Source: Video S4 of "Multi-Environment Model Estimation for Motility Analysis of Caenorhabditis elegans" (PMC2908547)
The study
The authors present image-analysis software (MEME) that learns the appearance of the worm and of the background from one hand-outlined image, then separates the worm from its surroundings and extracts its midline ("skeleton"). They test it on worms in several environments.

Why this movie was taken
It is the liquid-drop swimming test. One young adult wild-type (N2) C. elegans, about 1 mm long, swims in a drop of M9 buffer (the large round outline; the text gives 5 ml, probably a lost symbol for 5 µl). There is no fluorescent marker. Three panels show the same moment: left, raw grey image; middle, computed segmentation (white = pixels called worm, black = background); right, raw image with the computed skeleton overlaid in red. Acquired at 28 frames per second; no clock is printed, and it is not stated whether every acquired frame is kept. Stated resolution 1/78 mm per pixel; panels may have been resized. No scale bar.

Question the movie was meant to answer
How does the worm's position and body shape change while swimming in a drop, and how do the computed segmentation and skeleton compare with the raw image?

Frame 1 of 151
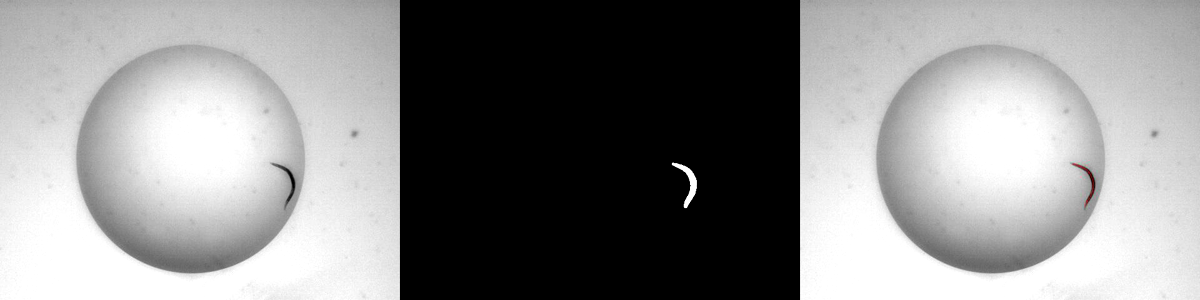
The animal is a single adult C. elegans swimming by bending its body from side to side in a drop of buffer, whose surface tension pens it in. It normally bends using 95 body-wall muscle cells, arranged in dorsal and ventral bands beneath a flexible cuticle and working against internal fluid pressure. From other work, cholinergic motor neurons excite the muscle on one side while GABAergic neurons relax the opposite side, and stretch feedback helps pass the bend along the body. In thin liquid, adults typically make long-wavelength, C-shaped bends that alternate at roughly 2 Hz, much faster than crawling on agar. The movie tests whether software can follow these rapid postures as the worm moves through the drop's uneven shading.

Here the worm is caught in one smooth C-shaped bend close to the drop's edge, with its hollow side facing the interior. The muscle on that side is therefore probably shortened and the opposite side lengthened, although one frame cannot show whether the bend is growing or relaxing. Head and tail, and so dorsal and ventral, cannot be assigned confidently. The segmentation recovers a single unbroken body, but blunts the tapered lower end and looks somewhat thicker than the raw worm; the skeleton follows the same arc.

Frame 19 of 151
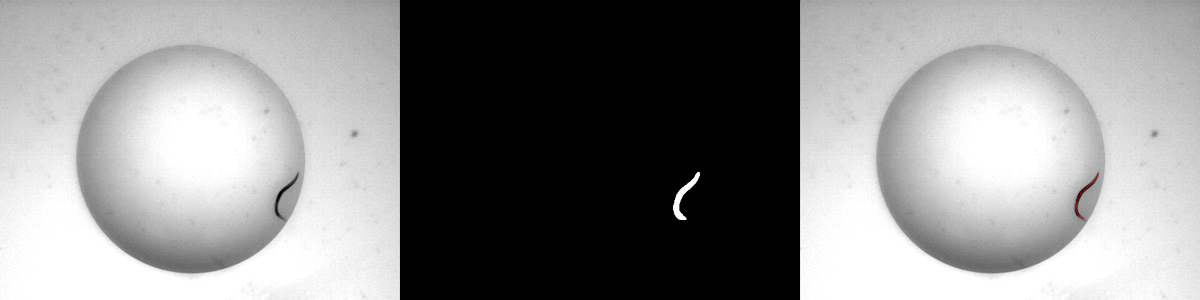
The worm is swimming by passing alternating bends along its body. It completes a little over one full cycle here, switching from a C hollow toward the interior to one hollow toward the drop edge and back, and ending in a shallow S. Matching postures recur about 14 movie frames apart. The worm jumps ahead by about two ordinary steps at frames 2–3 and 14–15, so one acquired frame is probably missing at each. A cycle is then about 15 acquired frames, or 0.54 s at 28 frames per second (1.9 Hz), which fits the known swimming rate.

Each new bend appears first at the lower end while the old one persists at the upper end, so the current S is a handover between opposing muscle bands rather than a separate posture. Motor neurons are probably exciting one side near the lower end while the previous contraction runs out farther along. The worm also advances lower end first, by about a fifth of its length per cycle. If this is forward swimming, the lower end is the head, though a reversal would reverse that assignment.

The segmentation follows each bend but still squares off the lower tip.

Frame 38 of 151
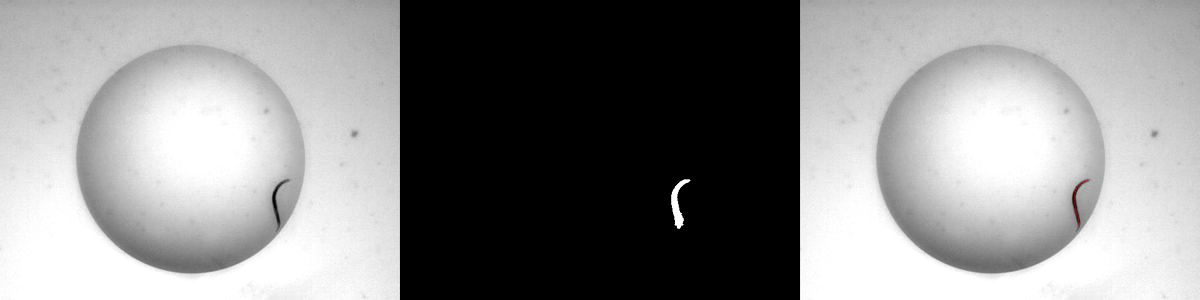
The worm keeps the same swimming rhythm, with bends still starting at the lower end and running toward the upper end. It passes from an S into a deep C hollow toward the drop edge, nearly straightens, forms a shallower C hollow toward the interior, then returns to the S and the deep C. It ends with the lower half relaxed while the upper end stays curled, as expected if the last contraction is running out there while muscle near the lower end switches sides.

Matching postures again recur about 14 movie frames apart, with one probable skipped frame at 27–28, so the period stays near 0.54 s. The worm advances only about one-seventh of its length per cycle. Its leading tip meets the drop edge during the edge-facing bends and swings about a fifth of a body length clear during the interior-facing one, so the liquid boundary is probably blocking or deflecting it once per cycle. In the leading half the edge-facing bend is about a third sharper than the interior-facing one, which could reflect that contact or a turning bias.

The mask turns ragged at this tip, where the dark drop edge probably resembles worm; this is not a body change.

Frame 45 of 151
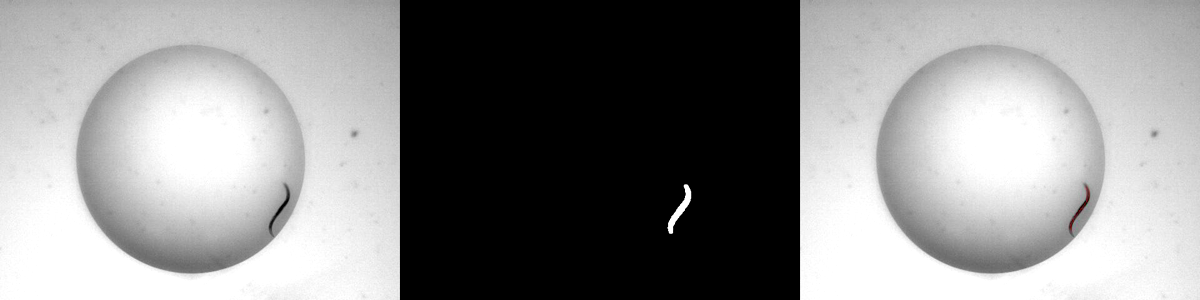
The worm completes about half a swimming stroke, sending one bend hollow toward the drop's interior along its body. The bend starts near the lower end as the old curl at the upper end straightens, deepens into a C at mid-body, then moves into the upper half while the lower tip hooks the opposite way. Contraction has probably passed along the muscle bands on the interior side, with the opposing bands now being recruited at the leading end.

This half-stroke takes about 7 movie frames, or roughly 0.28 s with one probable skipped frame at 40–41, which fits a period near 0.54 s. The bend crosses over half the body in about 5 frames, implying a wavelength longer than the worm, as is known for swimming in thin liquid [PMC4277086].

The interior-facing bend is still shallower in the leading half than the edge-facing bend before it, but sharpens as it reaches the trailing half. The imbalance therefore depends on position along the body and is not one uniform turning bias. The body advances only about a tenth of its length, and its leading tip swings clear of the liquid boundary with the interior-facing bend before returning to it. The mask sheds its ragged spurs but clips the hooked tip.

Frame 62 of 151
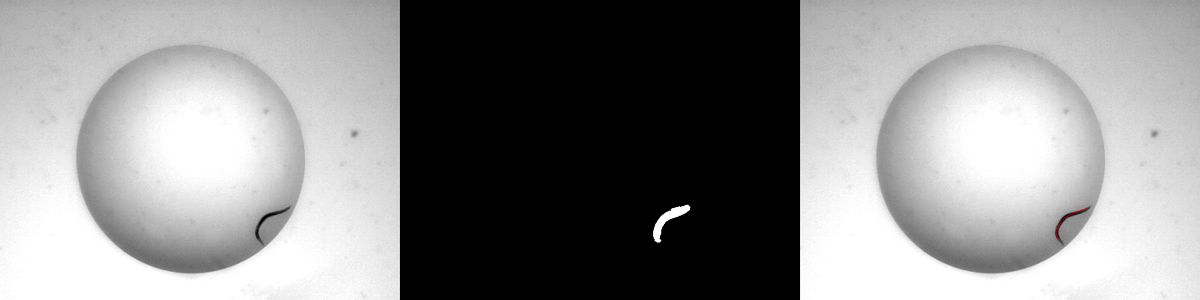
The worm completes a full swimming cycle and starts another, with both muscle sides taking their turn. A C hollow toward the drop edge forms in the lower half, moves into the upper half as the lower half straightens, then gives way to a C hollow toward the interior and finally to the edge-facing C again. Each bend still starts at the lower end, so the motor circuit has probably not reversed its wave.

Matching postures recur about 14 movie frames apart, or about 0.54 s with one probable skipped frame at 52–53, so the rhythm is unchanged.

The interior-facing bend is the sharpest yet in the leading half and swings the leading tip nearly 0.4 body length off the rim before the next edge-facing bend brings it back. The body advances roughly a quarter of its length in that cycle while its axis turns with the curve. The worm therefore does not slide steadily along the liquid boundary but meets it once per cycle. The edge seems to deflect the worm rather than block it, though active steering cannot be excluded.

The mask becomes ragged, then too thick, and clips the lower tip near the dark rim; the raw body keeps its slender taper.

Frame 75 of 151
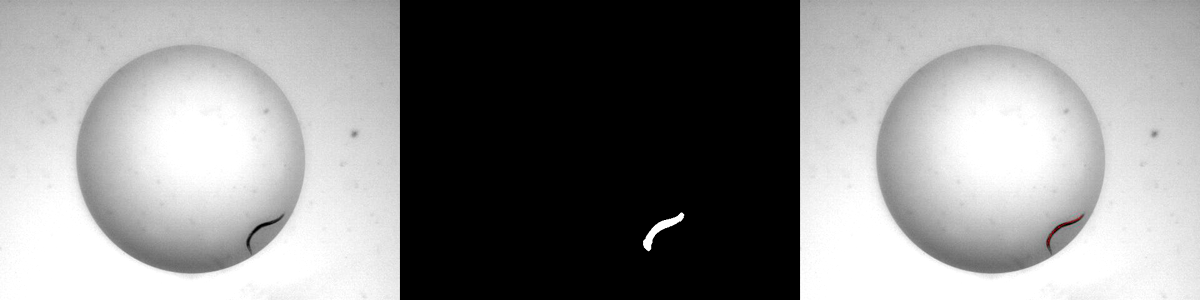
The worm completes almost exactly one more swimming cycle, so its motor circuit is holding a steady rhythm with no pause or reversed wave. The C hollow toward the drop edge deepens, then survives only at the upper end as the lower half straightens. An interior-facing C replaces it, runs out through the upper end, and leaves the lower half bending toward the edge again.

The worm slightly trails the phase it had 13 movie frames ago, as expected if its period is still about 0.54 s: with one probable skipped frame at 65–66, this interval spans about 14 of the 15 acquired frames in a cycle. The interior-facing bend shifts from the lower half into the upper end within about 4 frames, probably as successive muscles on that side contract and then relax.

The body advances about a fifth of its length along the rim, suggesting continued edge-guided swimming. The mask now also pinches the trailing upper end into a knob, although the raw body tapers smoothly there.

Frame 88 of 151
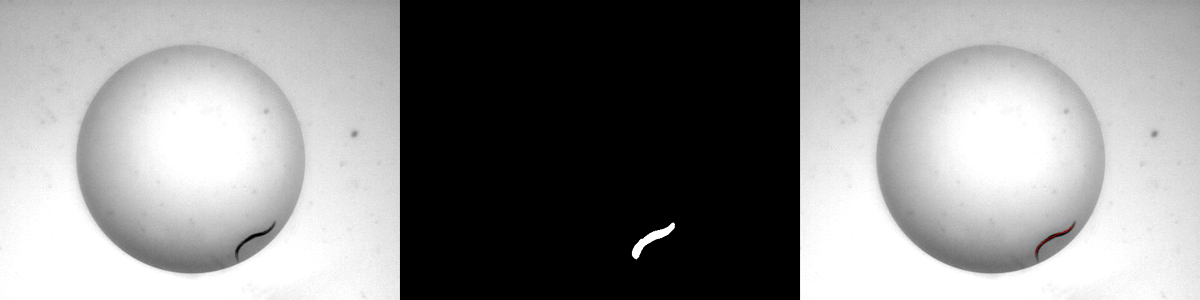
The worm repeats nearly the same full stroke, and its two muscle sides share the cycle about equally. The deep C hollow toward the drop edge and the deep C hollow toward the interior are about 7 movie frames apart, half of the roughly 14-frame period, so the alternating drive to opposing muscle bands is probably balanced in time. At mid-body the two bends also peak at nearly the same depth, so the curved path is better explained by the rim than by a one-sided bending bias. Between these Cs the lower half straightens and reverses first while the upper end holds the old curl, so the wave still runs the same way.

The body again gains only about a fifth of its length, roughly 0.4 mm/s for a 1 mm worm. In other work, such slip is typical: swimming worms advance only a fraction of a wavelength per cycle [PMC2430527], because in watery fluid sideways drag only modestly exceeds lengthwise drag.

The mask fattens the leading end near the rim and at times cuts off the trailing sixth or so of the body. The skeleton follows the main bends but stops short there too; the raw worm has not shortened.

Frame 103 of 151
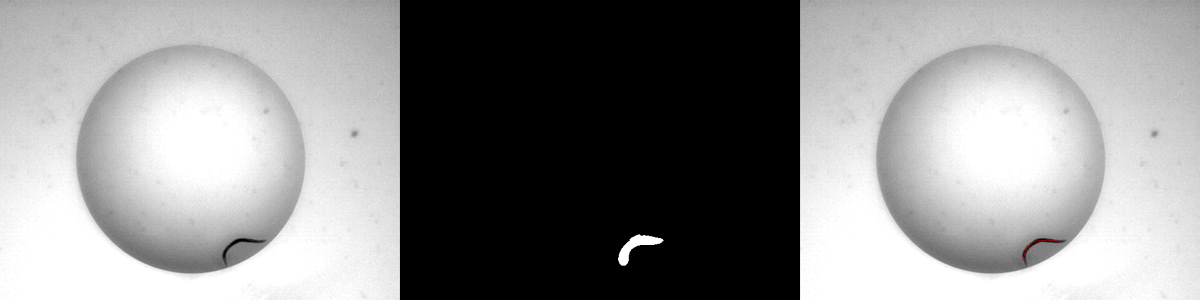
The worm completes slightly more than one swimming cycle, and its motor circuit shows no slowing, pause or wave reversal. The edge-facing bend in the lower half deepens into a C and survives only at the upper end while the lower half straightens. An interior-facing C then forms, peaking about 8 frames after the first, and runs out the same way as the lower half bends toward the edge again. The current posture lies about two frames beyond the starting phase. That agrees with the same 0.54 s period, because acquired frames are probably missing at 90–91 and 102–103. Both bends remain deep, so there is no sign of fatigue.

The leading end moves on by about a fifth of its length, and the body axis turns further with the rim. In other work, undulating nematodes can be held near surfaces by collisions and fluid forces, so this worm may follow the rim without sensing it, though touch could contribute.

The mask broadens the slender leading end, most clearly in the interior-facing C, and during both Cs it drops up to a quarter of the trailing end. The skeleton keeps the main bend but is shortened with the mask.

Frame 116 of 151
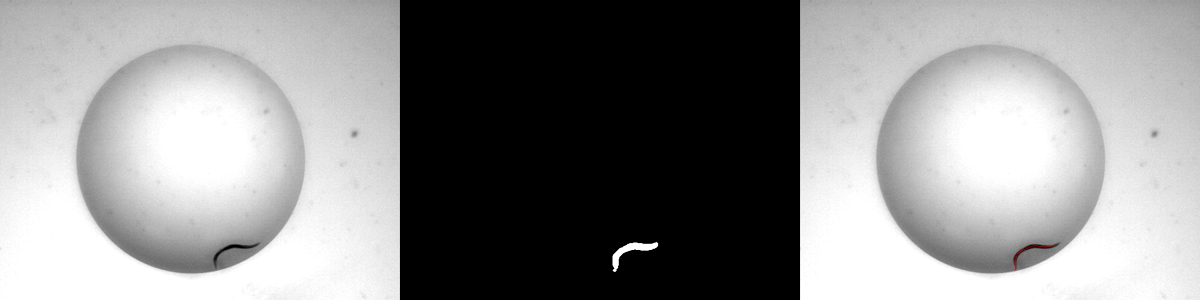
The worm completes just under one swimming cycle, and bends still start at the leading lower end. The edge-facing bend deepens into a C, then lingers only at the upper end as the lower half straightens. The body passes through an almost straight posture, slightly hooked in opposite directions at its two ends, and about 3 frames later forms the interior-facing C. That bend runs into the upper half as the leading end curls toward the edge again.

The near-straight posture is therefore probably a fast handover between opposing muscle bands, not a rest. It lasts too briefly to suggest a pause in motor output. The upper end still carries a remnant of the interior-facing bend that was weaker 13 movie frames ago, so the period is still about 14 movie frames, or 0.54 s with one probable skipped frame at 115–116.

The leading tip gains nearly a fifth of a body length along the rim and the body's centre about an eighth. The mask slims toward the raw worm's width, but pinches the leading tip into a bead at the drop edge; the skeleton follows both bends of the S.

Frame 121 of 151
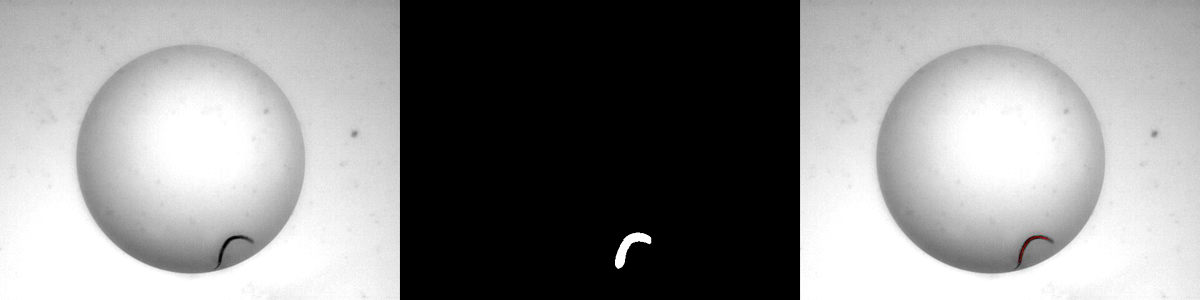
The worm carries one edge-facing bend from its lower half into its upper half in about a third of a swimming cycle. The last interior-facing curl at the upper end disappears within a frame or two, so the whole body briefly forms a single C, deepest about 3 frames in. The lower half then straightens while the upper half stays hooked. Muscle on the edge-facing side has probably been recruited progressively along the body and is now relaxing near the leading end, where the opposing band should take over next.

The bend needs only about 3 frames (0.1 s, with no sign of a skipped frame here) to go from the deepest C to mostly the upper half, in line with the earlier wave-speed estimate. The leading tip stays at the rim with little net advance, so progress is hard to judge over part of a stroke.

The mask thickens abruptly as the C deepens and later blunts both ends. The raw body stays slender, so this is a segmentation error rather than muscle shortening swelling the worm.

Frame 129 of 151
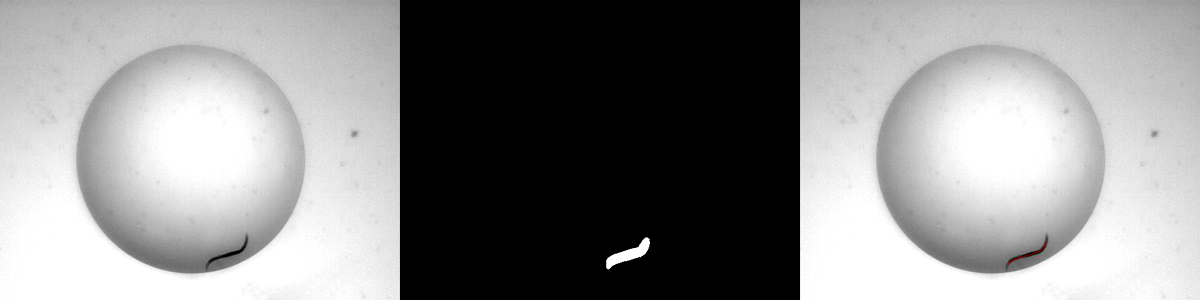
The worm makes the predicted switch: muscle on the interior-facing side takes over at the leading end, and its bend runs along the body in slightly more than half a swimming cycle. The leading half first straightens while the old edge-facing hook remains at the trailing end. Within about 3 frames it curves toward the interior, and the bend then deepens into a C, moves into the trailing half and remains only near the trailing end as the leading tip hooks toward the edge again. This final S best resembles the one 14 movie frames earlier, supporting a steady period.

In other work, B-type motor neurons are required for bends to propagate, and short-range sensing of body curvature is thought to pass each bend to the next segment [PMC4277086]. The ordered spread fits that, but posture alone cannot separate it from local rhythm generators.

The leading tip shifts along the rim by about a fifth of a body length, part of it sideways swing. The mask stays too thick and blunts the tapered ends, but its main bends match the raw worm.

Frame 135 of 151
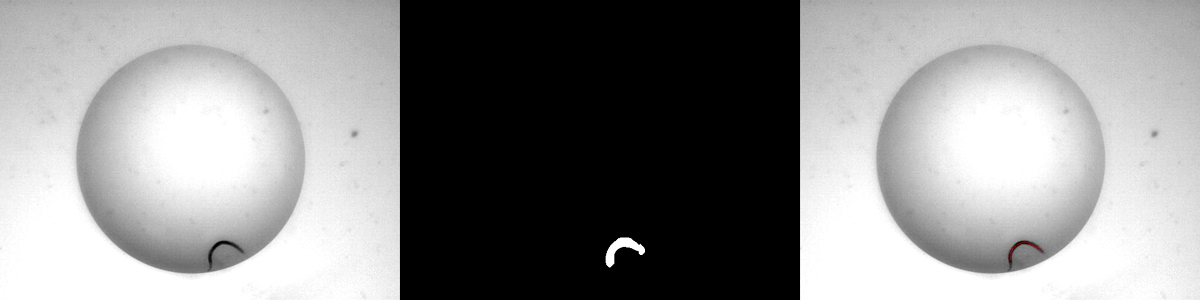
The worm's edge-facing muscle takes over the whole body, turning the S into a deep C hollow toward the drop edge. The bend starts at the leading end, reaches mid-body within about 2 frames, and replaces the last interior-facing curl at the trailing end about 1–2 frames later. The C is deepest within the last frame or two. Mid-body is still strongly bent while the leading quarter has begun to straighten, so the wave is already moving on toward the trailing end.

This stroke keeps close to the usual rhythm. The previous edge-facing C was deepest about 15 frames ago, only about one frame more than usual. The leading tip stays at the rim with almost no net advance, so contact may be loading the bend. In other work, higher mechanical load slows undulation [PMC4277086], but a one-frame difference is within ordinary stroke-to-stroke variation and does not show it here.

The mask remains too thick and pinches the tapered trailing tip into a knob, while the skeleton follows the C.

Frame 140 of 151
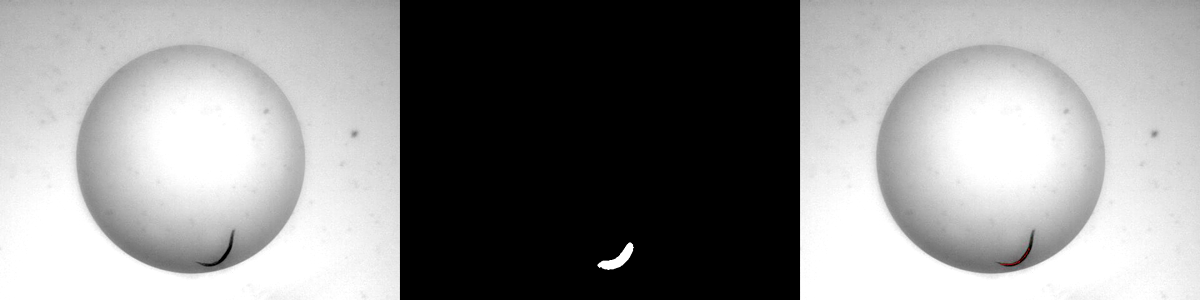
The worm passes drive from the edge-facing to the interior-facing muscle, with no stall or reversal. The leading half straightens first while the trailing end keeps the old edge-facing hook. The body is then almost straight for about a frame before the leading end curves toward the interior, and that bend spreads into a C by the current frame, still building toward the trailing end.

The last edge-facing C was deepest about 6 frames ago and the interior-facing one is close to full depth, so this half-stroke is running at its usual length of about 7 frames. The handover is neither slowed nor hurried by the preceding time at the rim.

As the interior-facing bend forms, the leading tip peels off the rim and ends about a fifth of a body length inside the drop. Its shift of roughly a quarter of a body length is therefore largely sideways swing, and the body's centre hardly advances. The mask first narrows at the trailing end, then loses about the last fifth of the body, and the skeleton stops short there too; the raw worm has not shortened.

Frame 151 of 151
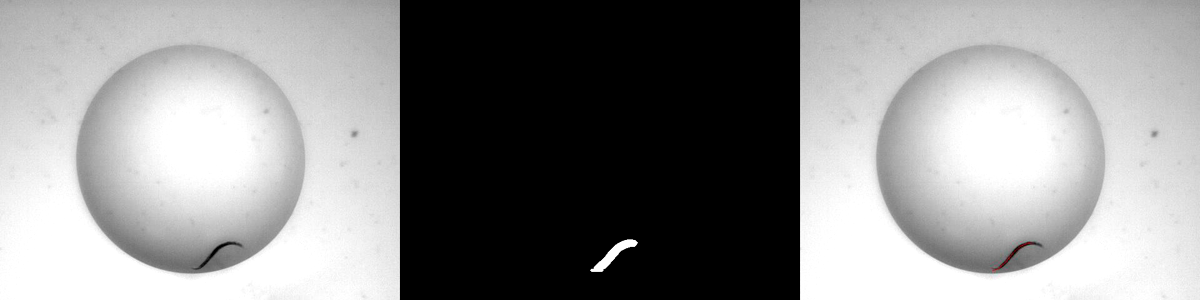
The worm's muscle drive switches back to the edge-facing side, and the new bend runs the length of the body. The leading tip hooks toward the rim while the trailing half keeps its interior-facing curl. The body passes through a flattened S, then forms one edge-facing C, deepest about 7 frames after the interior-facing C. The leading half finally straightens, leaving the hook at the trailing end.

Successive edge-facing Cs are about 14 frames apart and the two half-strokes are each about 7, so opposing muscle bands still share the cycle evenly. The last two to three cycles may be slightly longer than the first ones (about 0.56 against 0.54 s), a change too small to interpret. The leading tip returns to the rim and stays there while the body bends around it, with almost no net advance. Over the last two cycles the worm has gained only about an eighth of its length per cycle, less than before. Contact may be limiting thrust, but the movie does not show why. The wave direction persists to the end of the movie.

The mask regains the trailing end and then clips it again in the last frame, while flaring the slender leading tip into a foot at the rim.

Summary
Adult *C. elegans* swims by alternately contracting dorsal and ventral body-wall muscle. Known motor circuits excite one side, relax the other and pass the bend along the body. In this movie, bends start at the lower, leading end and run toward the upper end throughout, with no visible pause or reversal. The worm's motion jumps by about two steps every 12–13 frames, so roughly one acquired frame in 13–14 is probably missing. Allowing for that, the movie spans about 5.8 s.

The worm completes nearly 11 cycles. Opposite C-shaped bends alternate about every 7 frames, joined by brief S or near-straight postures, and each cycle takes about 14 movie frames (about 0.54 s, 1.9 Hz). The half-strokes stay even from beginning to end, and the period lengthens by no more than a few per cent.

The leading tip meets the rim during each edge-facing bend and swings clear, by up to 0.4 body length, during each interior-facing bend. The worm advances about a seventh to a quarter of its length per cycle at first and about an eighth in the last two cycles. By the end its centre has travelled about 1.7 body lengths, one-sixth of the way around the drop, while its axis turns with the rim. The leading end is probably the head, but anatomy does not confirm this.

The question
The movie clearly answers how position and body shape change: the worm follows the rim while cycling through C and S postures (frames 1, 45, 103, 129, 151). It answers the software comparison only partly. The mask tracks the worm's location and main bends, and the skeleton usually follows the midline. Agreement is best early on and weakens near the dark rim: the mask's area grows by about 40% between the first and last fifths of the movie, although the raw worm's width hardly changes. The mask also drops about a sixth to a quarter of the trailing end around frames 77, 85, 91, 99 and 140–143, shortening the skeleton, and flares the leading tip at 151. Width, length and tip curvature from the mask are therefore unreliable here. Without hand-drawn outlines the error cannot be fully measured, and the inferred missing frames leave absolute rates provisional.

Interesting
1. The worm stays along the rim despite deep bends to both sides, and averages about 0.3 mm/s, faster than the 0.12 mm/s reported for worms in bulk fluid in another study [PMC2430527]. Collisions and fluid forces could hold it there and give it something to push against, without active steering. I am confident of the rim-following, but not of its cause; worms differ and the speeds come from different set-ups. In that study, touch-defective *mec-4* worms failed to swim faster among posts, so compare them with wild type in drops of different sizes and in open fluid.

2. The two sides take equal time but do not bend equally. In the leading quarter the edge-facing bends are about a third sharper than the interior-facing ones; toward the trailing end the reverse holds. The pattern recurs from cycle to cycle, so I am fairly confident of it, but not of its cause. Rim contact at the leading tip or a dorsal–ventral difference in the worm could produce it. Film the same worm circling the other way and in open fluid, with muscle calcium imaging.

3. The wave is roughly twice as long as the body, yet each cycle advances the worm only about a fifth of its length or less. This suggests large slip, with moderate confidence; rim contact could add to it. Measure wave speed and advance by hand-traced midlines in open fluid, near walls and at several viscosities.

